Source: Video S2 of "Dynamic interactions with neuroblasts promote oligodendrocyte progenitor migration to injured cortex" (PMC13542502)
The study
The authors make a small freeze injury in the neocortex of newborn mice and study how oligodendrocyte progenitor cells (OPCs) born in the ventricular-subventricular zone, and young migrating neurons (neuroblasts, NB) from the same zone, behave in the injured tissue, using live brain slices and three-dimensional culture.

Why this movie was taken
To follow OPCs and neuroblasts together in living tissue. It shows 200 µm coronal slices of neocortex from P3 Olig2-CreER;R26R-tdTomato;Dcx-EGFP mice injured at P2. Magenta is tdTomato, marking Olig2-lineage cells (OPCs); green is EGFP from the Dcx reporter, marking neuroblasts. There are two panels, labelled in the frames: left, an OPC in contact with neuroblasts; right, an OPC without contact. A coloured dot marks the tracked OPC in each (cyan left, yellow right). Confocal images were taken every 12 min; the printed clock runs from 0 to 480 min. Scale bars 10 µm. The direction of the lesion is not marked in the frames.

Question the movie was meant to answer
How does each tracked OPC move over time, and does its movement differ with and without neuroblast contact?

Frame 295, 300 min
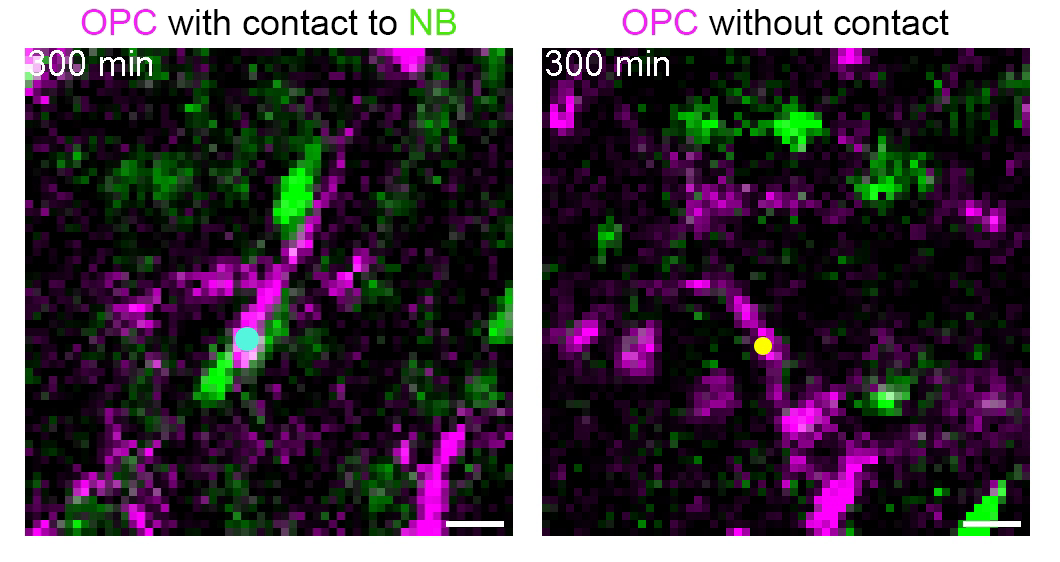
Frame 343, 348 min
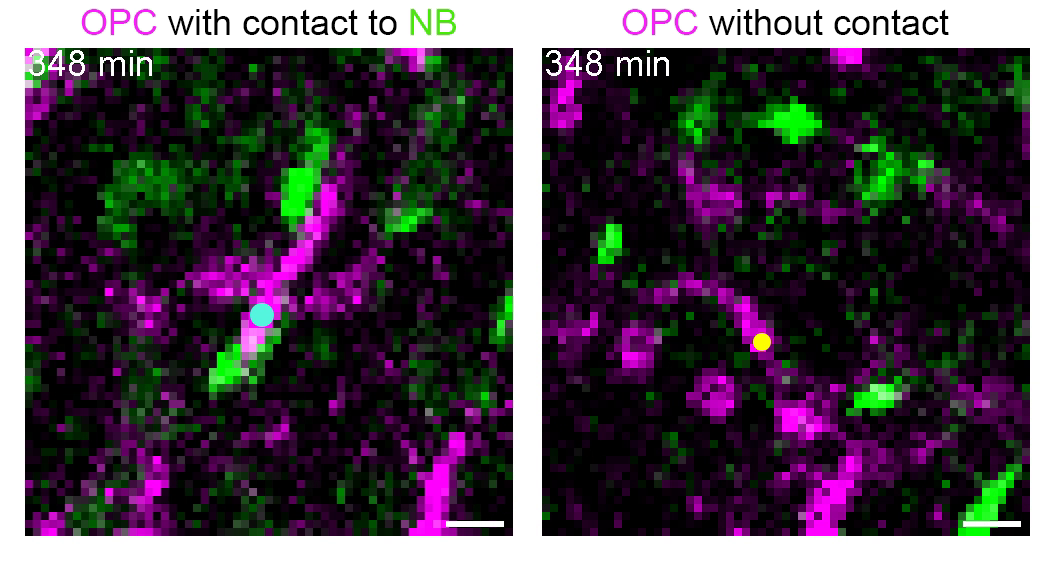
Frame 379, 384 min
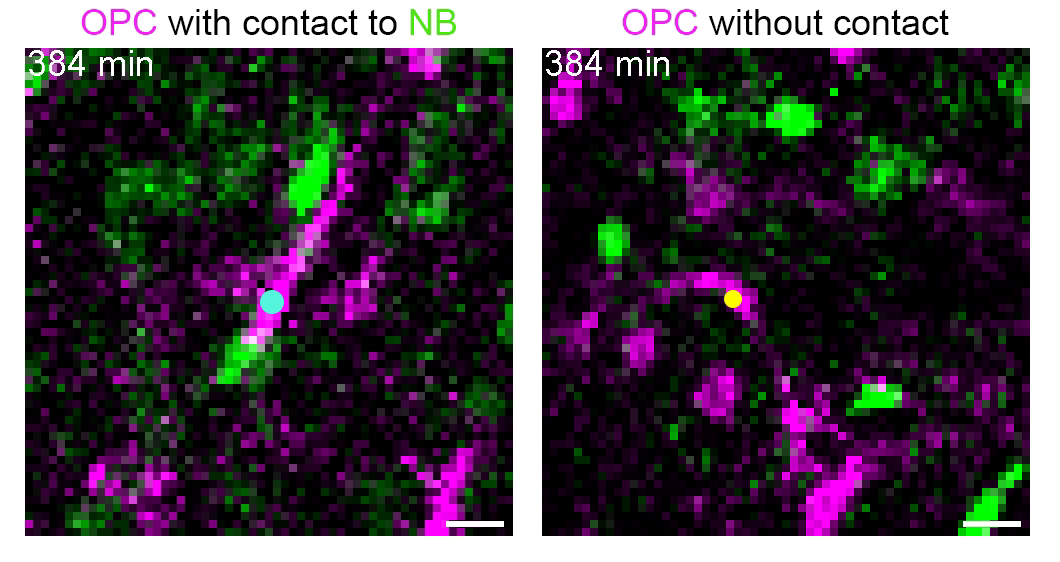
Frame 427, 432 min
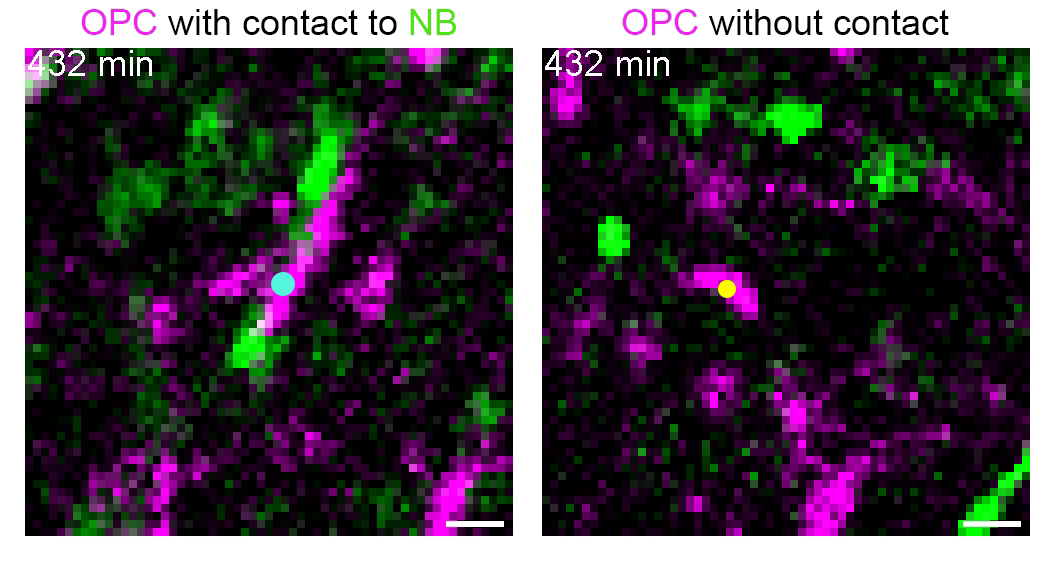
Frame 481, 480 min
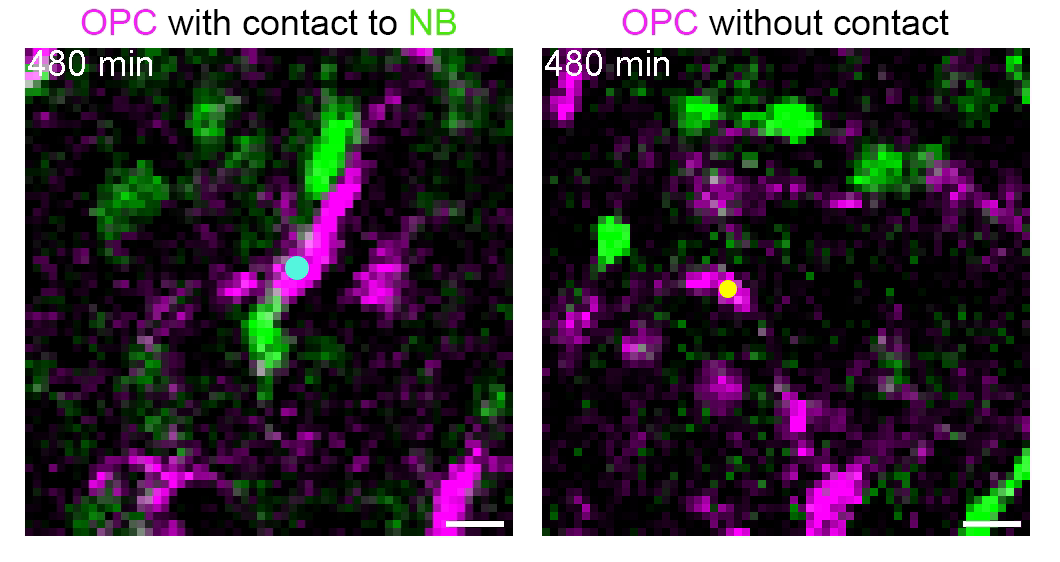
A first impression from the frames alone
The 'non-contacting' OPC re-steers toward a neuroblast that settles nearby, then retracts without clearly reaching it. Seen: a compact EGFP-positive cell becomes visible at about 264-276 min and stays almost fixed to 480 min. The OPC's process bends sideways toward that side at 276-300 min and arcs that way by 348 min. Its visible tip stops roughly 10-12 µm short. The soma surges at 348-384 min, then the process shortens and the cell stalls. A neuroblast that crossed the untracked OPC's path was close to this spot at 192 min, so it may be the same cell after a dim interval. The notes describe the bend but not this possible target. Inference: the neuroblast may attract the OPC at a distance or through filopodia too thin to resolve, and polarity may collapse when stable contact fails. That would make this cell a failed contact rather than a contact-free control. Chance or a shared scaffold could equally explain one event.

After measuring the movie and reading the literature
Progenitor's turn does not aim at neuroblast
In one injured newborn mouse brain slice, one migrating glial progenitor bends sideways, but the bend turns past the nearby young neuron and instead overlies a faint labelled strand that was visible hours earlier.

Two things must be said first. The decisive tests, depth from z-stacks, many cells and neuroblast removal, cannot be run: the frames are projections and this is one OPC in one movie. And the test for my preferred account is only borderline.

The first reader saw a supposedly contact-free OPC bend its process toward a Dcx-EGFP cell, and proposed attraction followed by failed contact. The parts are real. The process, climbing at about 48°, gains a level arm at 240-300 min. A nearly immobile EGFP cell appears from 264 min. The tip stays about 12 µm from its centre, and the soma jumps about 9 µm at 348-384 min, then nearly stops.

Attraction is not supported. The arm turns past the cell's bearing, missing by about 55° at 348 min, and stable EGFP signal lags the arm (300 versus 276 min). But the evidence is not one-sided: of eight EGFP objects this is the nearest and best aligned, and an EGFP object near the spot at 192-204 min may be the same cell. The 'retraction' is mostly soma advance; the tip gives back about 4 µm, as expected for saltatory OPC movement.

The magenta channel offers another route. After drift correction, faint tdTomato contrast lies along the future arm at 19 of 19 time points from 0 to 216 min, and a ridge found in even frames holds in odd ones (59 versus 7). Placing the same curve elsewhere matches it in 1-7% of cases without a position search and 4-15% with one; uncorrected, 10-17%. Signal between strand and OPC process is low at 216-228 min and filled by 288-300 min, though a second gap measure was inconclusive. I infer, at about even odds, that the process met and followed this strand. Seen: the overlap and its order. Untested: that the strand guided the cell, whose process it is, and whether they share a depth.

Brightening of static cells at 228-348 min suggests a depth shift that may explain part of the EGFP cell's 'arrival'.

None of three other movies can test this. Passages read in the paper do not mention the turn but report that over half of bipolar OPCs touch radial glial fibres. Figure 3 could not be opened. This remains one likely ordinary path-following turn; nothing shows that this cell was a failed contact.

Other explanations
1) Chance turn or an unlabelled scaffold such as radial glia or vessel, with the strand coincidental (about 0.3). For: borderline strand null; paper finds more than 50% of bipolar OPCs touching radial glial fibres and about 30% touching vessels. Against: arm within 0-1 block of the strand in every window. No scaffold is labelled here.

2) Neuroblast attracts the OPC at a distance or through thin filopodia (about 0.12). For: turn is to the side of the nearest EGFP cell, 1 of 8; EGFP object near the spot before the bend. Against: arm turns past its bearing and ends below it; stable EGFP signal follows the arm. Not excluded in projection.

3) Depth or focus shift as the main cause of the arm and EGFP cell 'appearing' (about 0.05; likely a contributor). For: a static tdTomato soma and other EGFP objects also brighten at 228-348 min, and the field drifts. Against: the soma later moves along the arm.

4) The strand is the OPC's own thin process (about 0.03). Against: low signal between them until 240 min; not fully excluded because the a check statistic is inconclusive.

5) Failed contact with polarity collapse (under 0.05). Against: no contact seen, and shortening is mostly soma advance.

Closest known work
Nearest: PMC13542502 (opened), same preparation. Same: OPC processes extend along scaffolds (radial glia), saltatory OPC movement in culture. Differs: no individual re-steering or following of a tdTomato strand in the passages read; contact between migrating OPCs was 0 of 51 in culture. Left as new: one OPC turning onto the line of a tdTomato strand, cause untested.
PMC9339236 (opened; commentary on Lepiemme 2022): embryonic OPCs repel interneurons by contact, which retract and change polarity. Opposite direction of influence; also cites OPC migration along vessels (Tsai 2016).
PMC4181976 (opened): zebrafish OPC processes retract on contact with motor exit point glia; cites homotypic OPC repulsion. Here neither contact nor fast retraction is shown.
PMC3648797 (opened): saltatory OPC migration with swelling before soma displacement. Same kind of jump and pause, in culture.
PMC1950908 (search result, not opened): radial glia can influence interneuron trajectory. Different cell.

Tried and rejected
Threshold tip-finding jumped to a neighbouring tdTomato soma after 276 min and gave false 15-17 µm distances; replaced by arm profiles. The strand test was refined after a weak first result: uncorrected fixed curve 10-17%, then split frames 2.9%, then the exact curve with drift correction, 1-15% depending on search and masking; all are reported and placements overlap, so fractions are not exact p values. Gap statistic in a check inconclusive (45 versus 39). Split-frame check in the gap columns was 28 against 12 above, so the gap is dim rather than empty.

